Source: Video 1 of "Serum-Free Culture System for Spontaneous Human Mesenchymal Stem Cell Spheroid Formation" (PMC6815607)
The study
The authors grow human mesenchymal stem cells (hMSCs) isolated from umbilical cord tissue and compare how they behave in standard medium with fetal bovine serum and in serum-free media containing knockout serum replacement (KSR).

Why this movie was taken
It follows live hMSCs in one of the serum-free media, MiPS, a medium designed for human pluripotent stem cells (DMEM/F12 with 20% KSR, L-glutamine, non-essential amino acids, 2-mercaptoethanol and 10 ng/ml bFGF). Cells were dissociated with trypsin into single cells and seeded on tissue culture dishes at 37°C, 5% CO2. A companion video shows a second KSR medium. Single panel, grey transmitted-light time-lapse on a BioTek Cytation 5; no fluorescent marker is mentioned. Filmed for 72 h; with 157 frames this would be roughly 28 min per frame if evenly spaced (interval not stated). No clock or scale bar is visible; the passage, the seeding density and the delay between seeding and filming are not given for this movie.

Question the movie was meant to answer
How do singly seeded hMSCs behave in this medium over three days, in shape, attachment, movement and arrangement?

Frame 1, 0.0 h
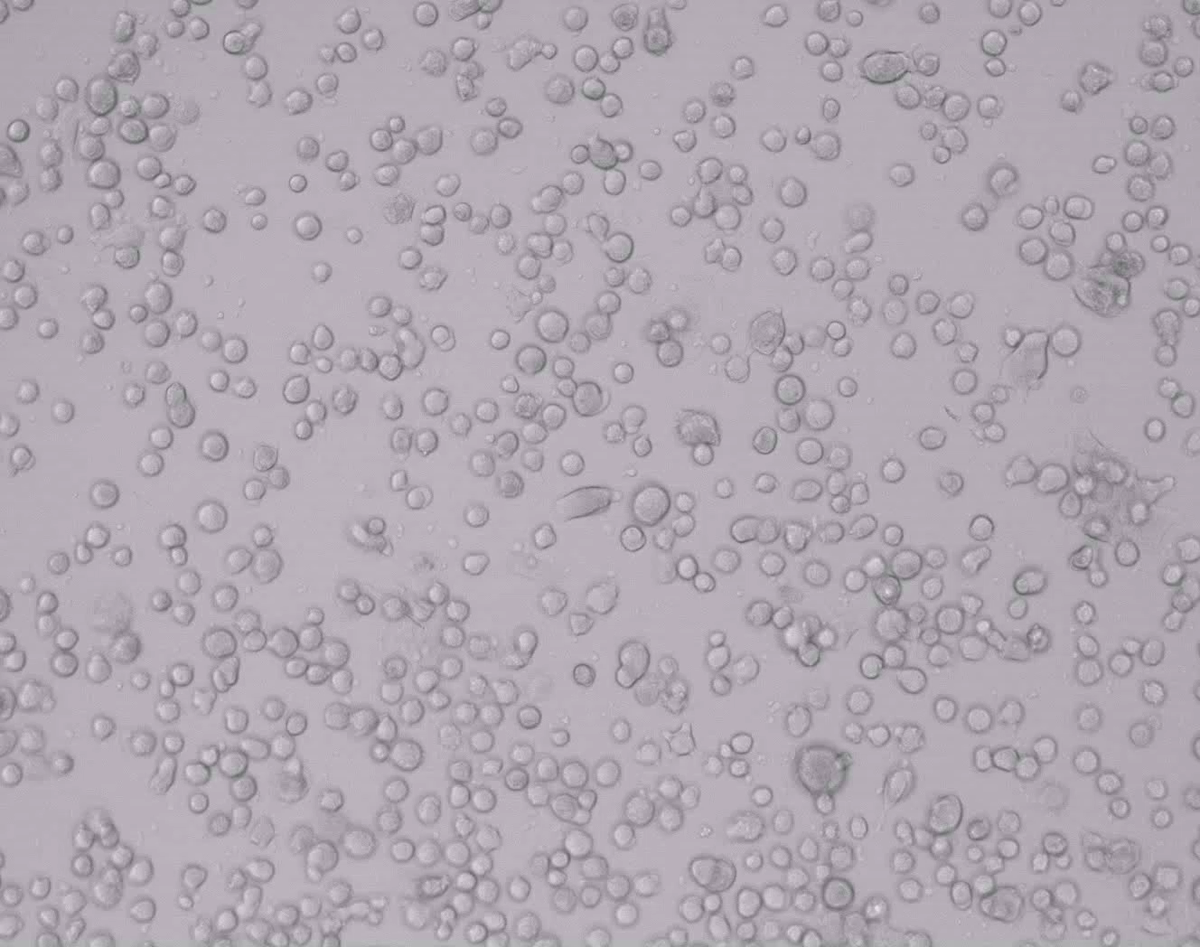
These are mesenchymal stem cells from umbilical cord, which normally live by adhesion. Their integrins grip matrix proteins such as fibronectin and vitronectin, focal adhesions form, and actomyosin stretches each cell into a flat, motile spindle. Trypsin cuts those contacts and trims surface proteins, so cortical tension pulls the cells into balls until they re-attach. In ordinary medium, serum supplies much of the adhesive protein that coats the plastic. MiPS replaces serum with KSR, generally rich in albumin and insulin but poor in attachment factors, and adds bFGF, a growth and motility signal. The cells may therefore have to rely largely on matrix they secrete themselves, and the movie tests whether they grip the dish, each other, or neither.

At the start, nearly all cells are still rounded, with smooth outlines and varied diameters, lying singly or in pairs and short chains. Such contacts could be chance settling at this density rather than true adhesion. A minority have begun to spread: a few are spindle-shaped or have thin, ruffled margins, and a few small clumps already include flattened cells, so the surface does permit some attachment. Some grainy, irregular bodies are probably damaged or dying cells. Roundness alone cannot separate recently seeded cells from cells failing to adhere; the next hours should.

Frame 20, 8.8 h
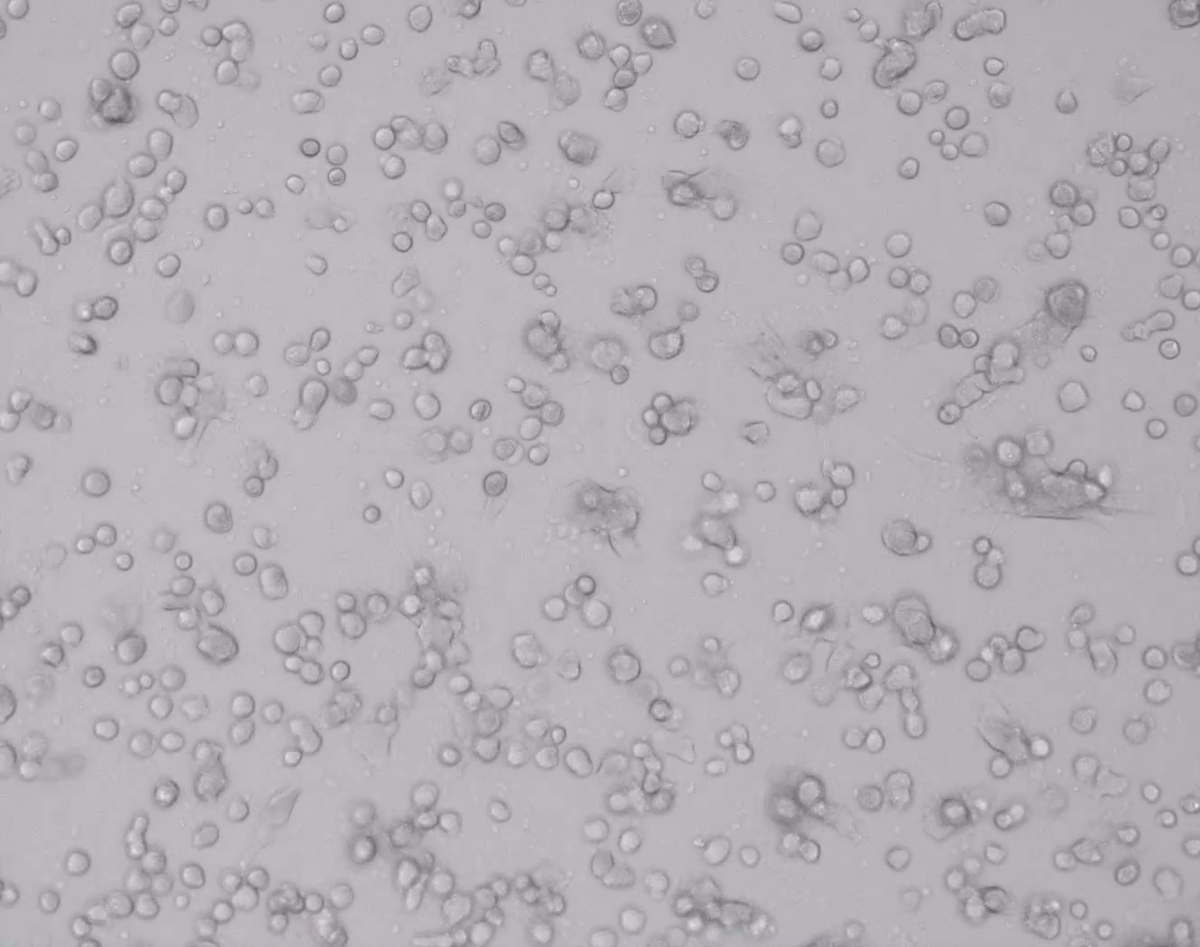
The cells are dividing into two behaviours: a minority gain traction on the dish, while most stay round and increasingly sit in clusters. After almost nine hours, slow recovery from trypsin becomes a weaker explanation for the roundness; poor grip in this medium, or reduced viability, now looks more likely. Fewer cells lie alone and more bare dish separates the groups, so the early contacts are becoming lasting ones, though some cells may have floated off.

The spread cells probably act as anchors and collectors. One clump with flattened cells first drew into a compact ball within about three hours, then spread again into an elongated group with thin, taut processes, with round cells riding on it. This suggests actomyosin contraction outpulling weak adhesions, then firmer attachment, perhaps on secreted fibronectin. Nearby, a stretched cell now links another clump to a short chain. Re-made cadherins probably hold neighbours together, but nothing here labels them.

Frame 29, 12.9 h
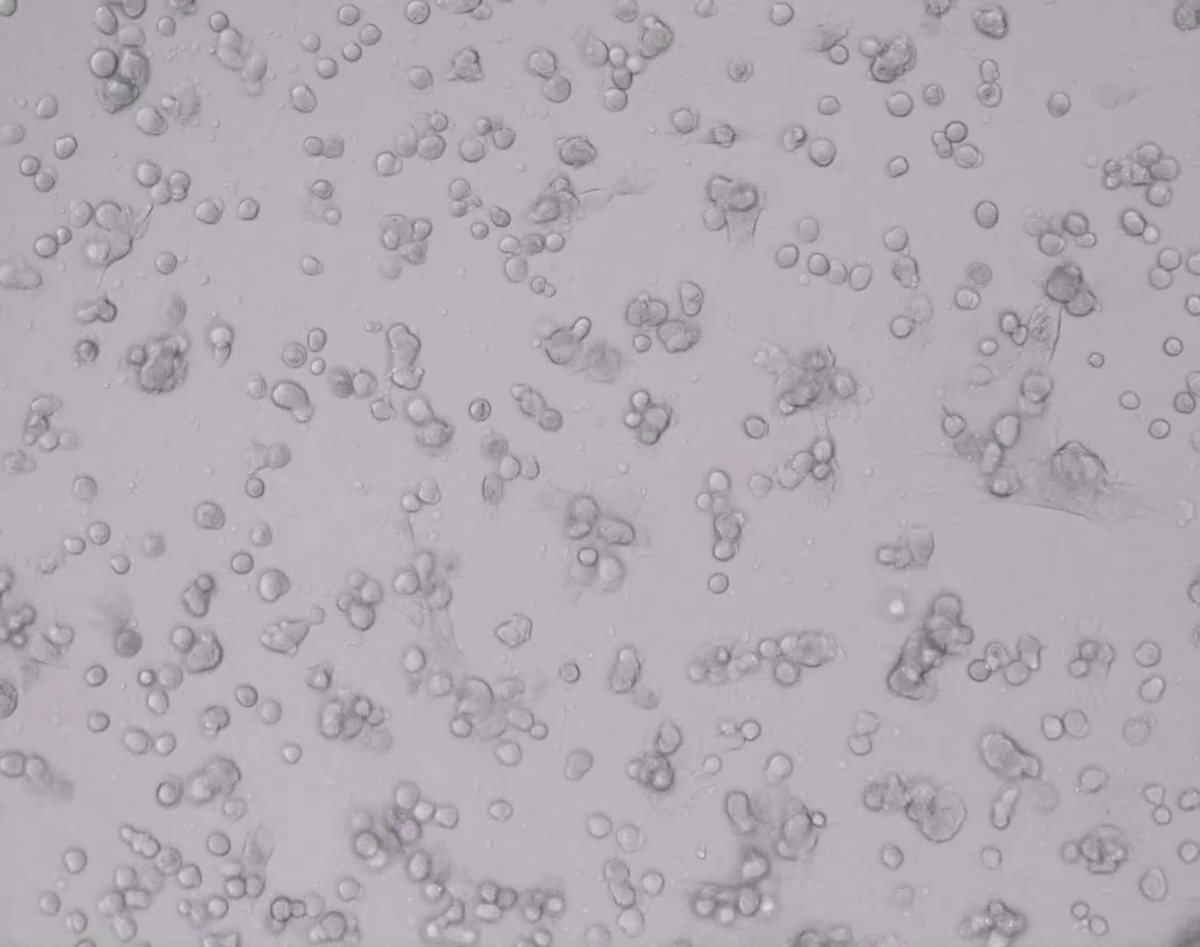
Coalescence is now driven mainly by the few cells that have traction, while the round cells are largely passive cargo. Many isolated round cells have hardly moved in four hours, so random drifting explains little of the clustering; groups containing a spread cell keep changing shape and joining others. In one case a cell with a thin, ruffled margin worked beside a small clump for about two hours, then within the last hour the two became one dense, elongated aggregate. Another spread group joined its neighbours in a row. Probably protrusions make the first contact, cadherins hold it, and actomyosin then pulls the bodies together, because cell–cell grip now exceeds grip on the dish.

Attachment remains reversible: a group with flattened cells drew into a compact ball by about 10 h and stayed so. The large anchored group has also bunched its body up, yet keeps a broad flat sheet on the dish, while a string of cells now nearly bridges it to the clump above.

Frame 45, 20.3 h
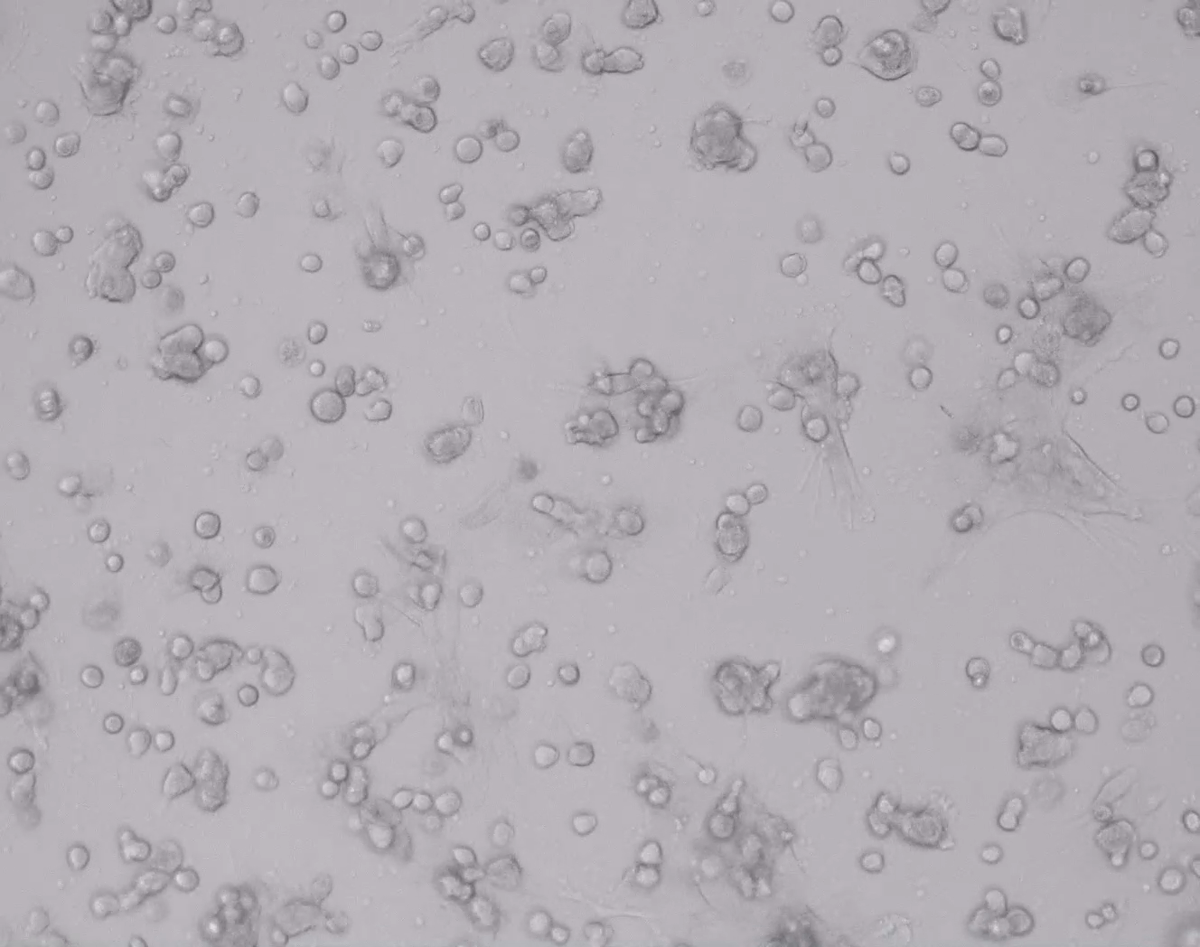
The clusters are now settling into two states, depending on whether grip on the dish or on neighbours wins. The large anchored group, domed at 12.9 h, has flattened into a broad, thin sheet with concave edges and radiating fibres, so the earlier idea that cell–cell grip exceeds grip on the dish does not hold everywhere. A second spread group reached the small clump beside it by about 15 h, and its round cells now sit on a flat base with splayed processes. Integrin adhesions have probably matured there enough to bear actomyosin tension.

Elsewhere, the elongated aggregate tightened into a smooth-edged mass, then in the last 1.5 h moved up against a neighbouring group that had also compacted. It probably holds the dish loosely, so traction and passive drift are both possible. Contact does not guarantee fusion: a taut process linked two clumps from about 14 to 18.5 h, then was lost. The clump it had reached compacted into a denser body, while the clump that sent it drew the process back and stayed ragged and partly spread. Many lone round cells remain passive.

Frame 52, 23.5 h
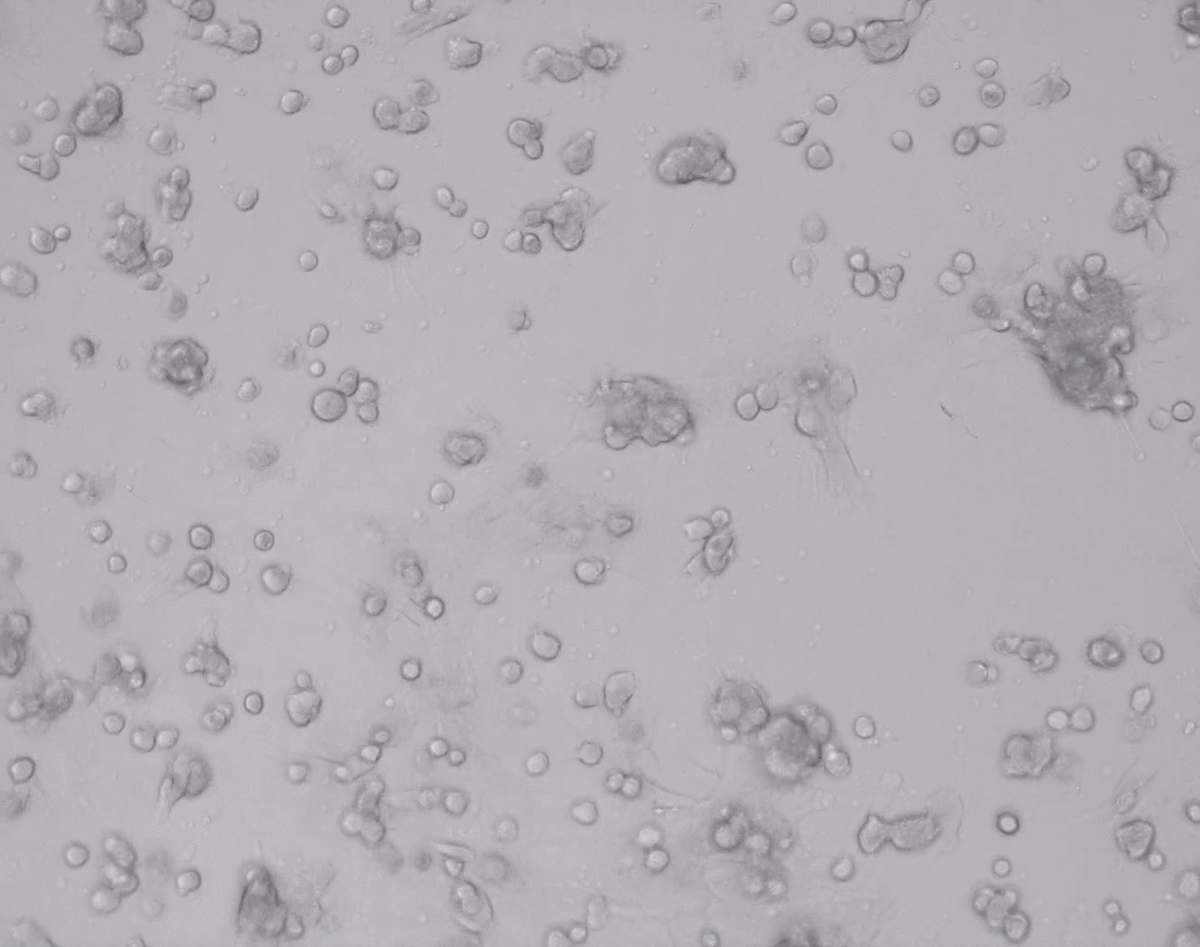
The large anchored sheet has lost its grip and been pulled into the clump above it, so my earlier reading that its adhesions had matured enough to bear the tension was too strong. It stayed spread until about 21.7 h, though by then the fibres beyond its far corner had faded and its lower edge had drawn taut. By 22.2 h the far corner had let go and the body had bunched up. Within the next half hour it recoiled into one dense mass with the upper clump, clearing the dish and taking along a small tethered pair of cells. Long spreading followed by collapse within about an hour suggests actomyosin tension: once the far adhesions failed, load probably shifted to the rest, while cell–cell links held and the upper clump served as the anchor.

Contraction is not universal, as the neighbouring group keeps its splayed processes. Elsewhere, a loose ring of cells closed into a single mass, and the two compact aggregates touched by 20.8 h and have stayed joined, though still as distinct lobes.

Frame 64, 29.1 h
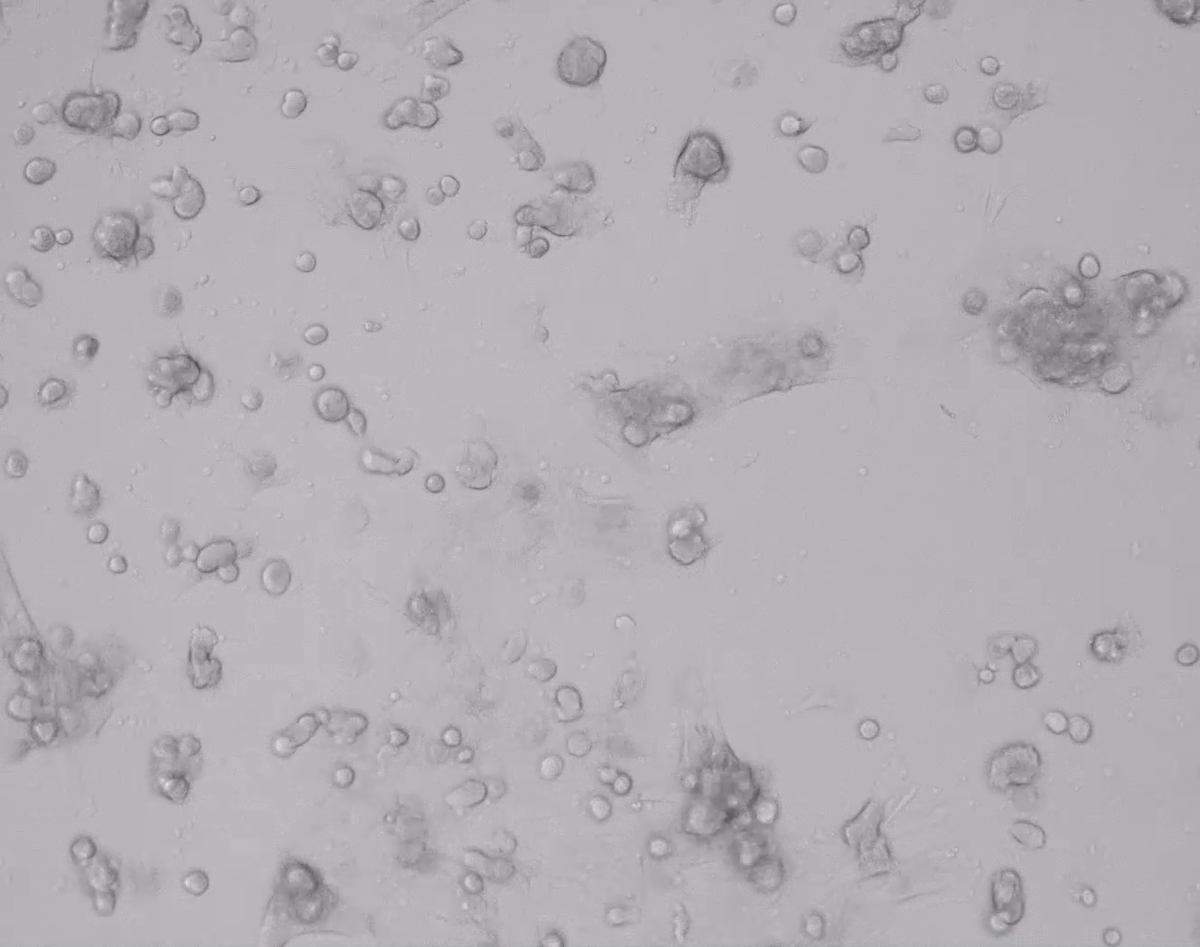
Compaction is proving reversible, and clusters now merge by reaching for one another as well as by recoiling. The two joined aggregates had stayed rounded lobes until about 24.5 h. One lobe then splayed processes onto the dish, and by 28.2 h the mass had linked with the spread group below it; by 29.1 h it had bunched up again while still holding radiating fibres. Its cells therefore kept working adhesion machinery inside the ball, and probably cycle between gripping and contracting.

The group I noted as keeping its splayed processes lost them between 25.4 and 26.3 h, took in the nearby pair of round cells and stretched toward the aggregate beside it. A continuous, concave-edged bridge now joins them, which suggests shared actomyosin tension. The large mass gained a small neighbouring group by 26.3 h and has become rounder. Elsewhere, small clusters are smoothing into near-spheres, as expected if cell–cell cohesion and cortical tension dominate there. Some lone cells remain round and nearly stationary.

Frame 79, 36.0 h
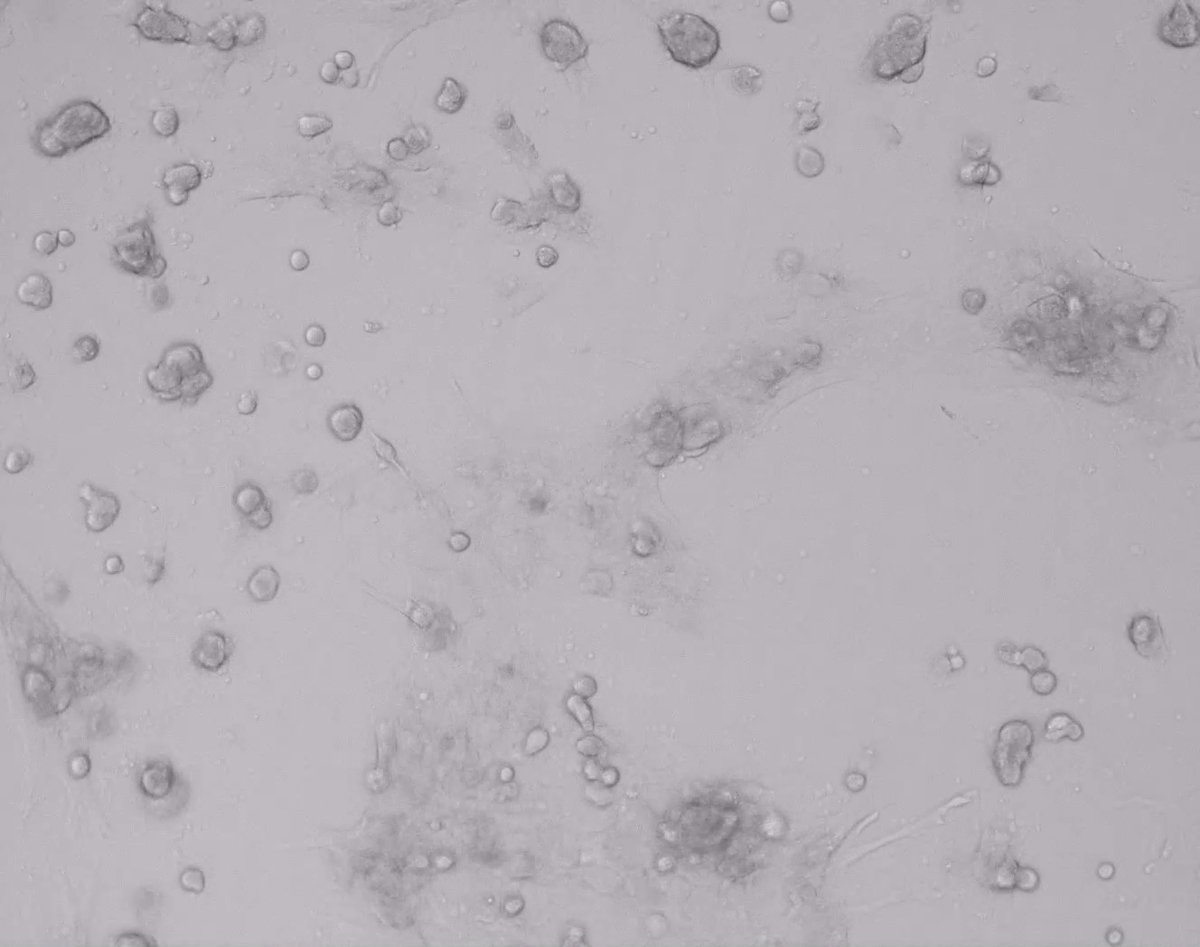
Grip on the dish now wins across much of the culture. Low in the field, a chain of round cells and a neighbouring group lost their separate outlines between about 30.5 and 32.3 h and settled into a broad, thin sheet, still flat at 36.0 h. The roundness I called passive was therefore reversible for some of these cells. Faint thin cells already lay there, so they may have supplied matrix, probably fibronectin, on which integrins could engage.

The large recoiled mass has also re-spread, its dense body ringed by a wide, taut-edged sheet, while the bridge persists and a new flat patch has grown out beside its far end. A formerly plump cell has become a thin bipolar spindle, the typical hMSC shape.

Where clusters lack such a base, cohesion still dominates: several small ones compacted into balls, and one tailed aggregate travelled away from its tail within about two hours, then rounded up, suggesting crawling, though drift after detachment is possible.

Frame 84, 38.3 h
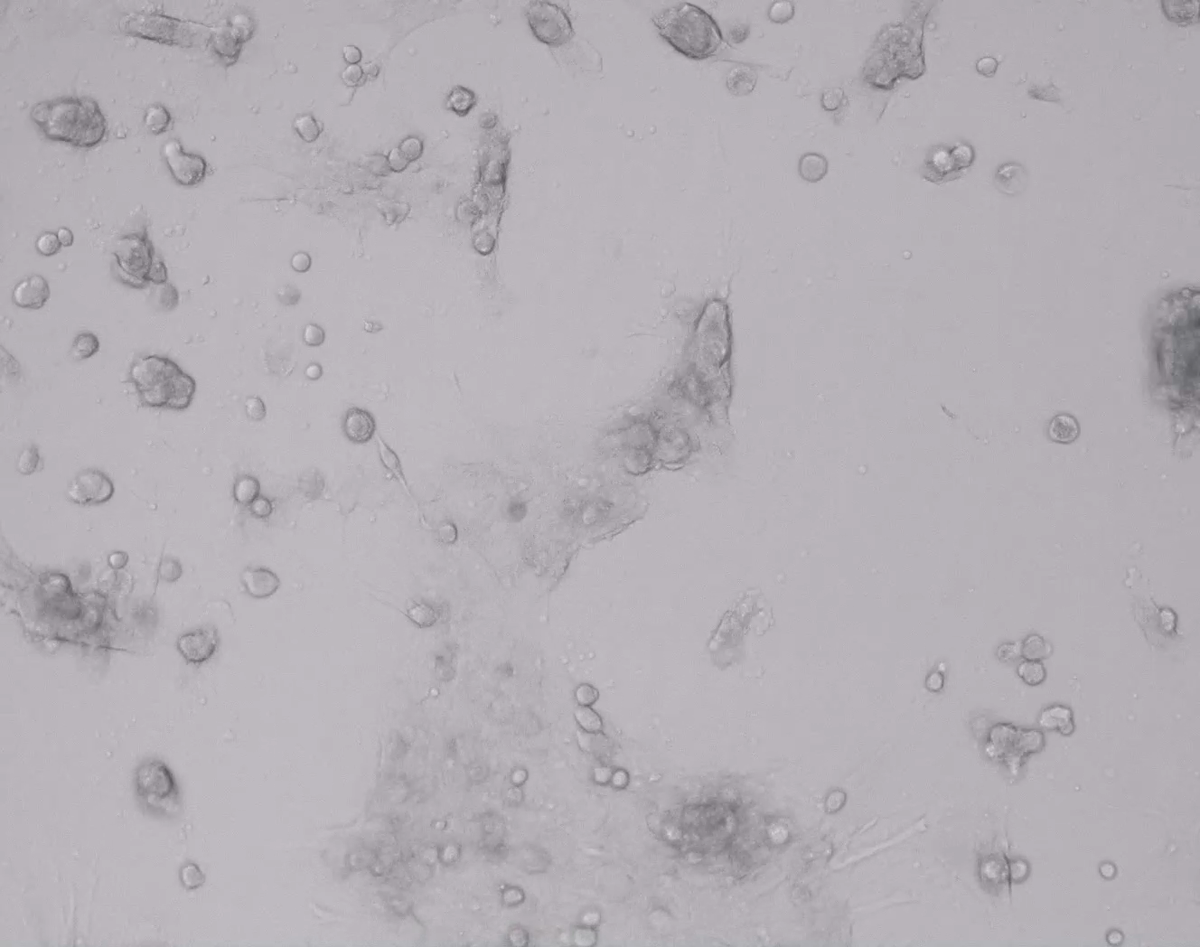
The long bridge has failed under its own tension, so grip on the dish was winning only provisionally there. The bridge and the large re-spread mass stayed in place until 37.8 h. By 38.3 h they had parted and recoiled in opposite directions: the mass drew into a dense body at the edge of the field, while the other end bunched into an upright, taut-edged group. The dish between them is clear, and cells lying along the bridge have gone with it. Opposite recoil is good evidence that actomyosin was loading the bridge. Whether cell–cell links or dish adhesions failed first is too fast to resolve.

The flat patch beside the bridge had already pulled back by 37.8 h, leaving a few cells behind, and may have shifted load onto it. Two other spread groups also contracted, whereas the low sheet remains flat, probably with more evenly shared adhesions. Meanwhile, a compact cluster near the lower right has put out blunt protrusions, so cells continue to switch both ways.

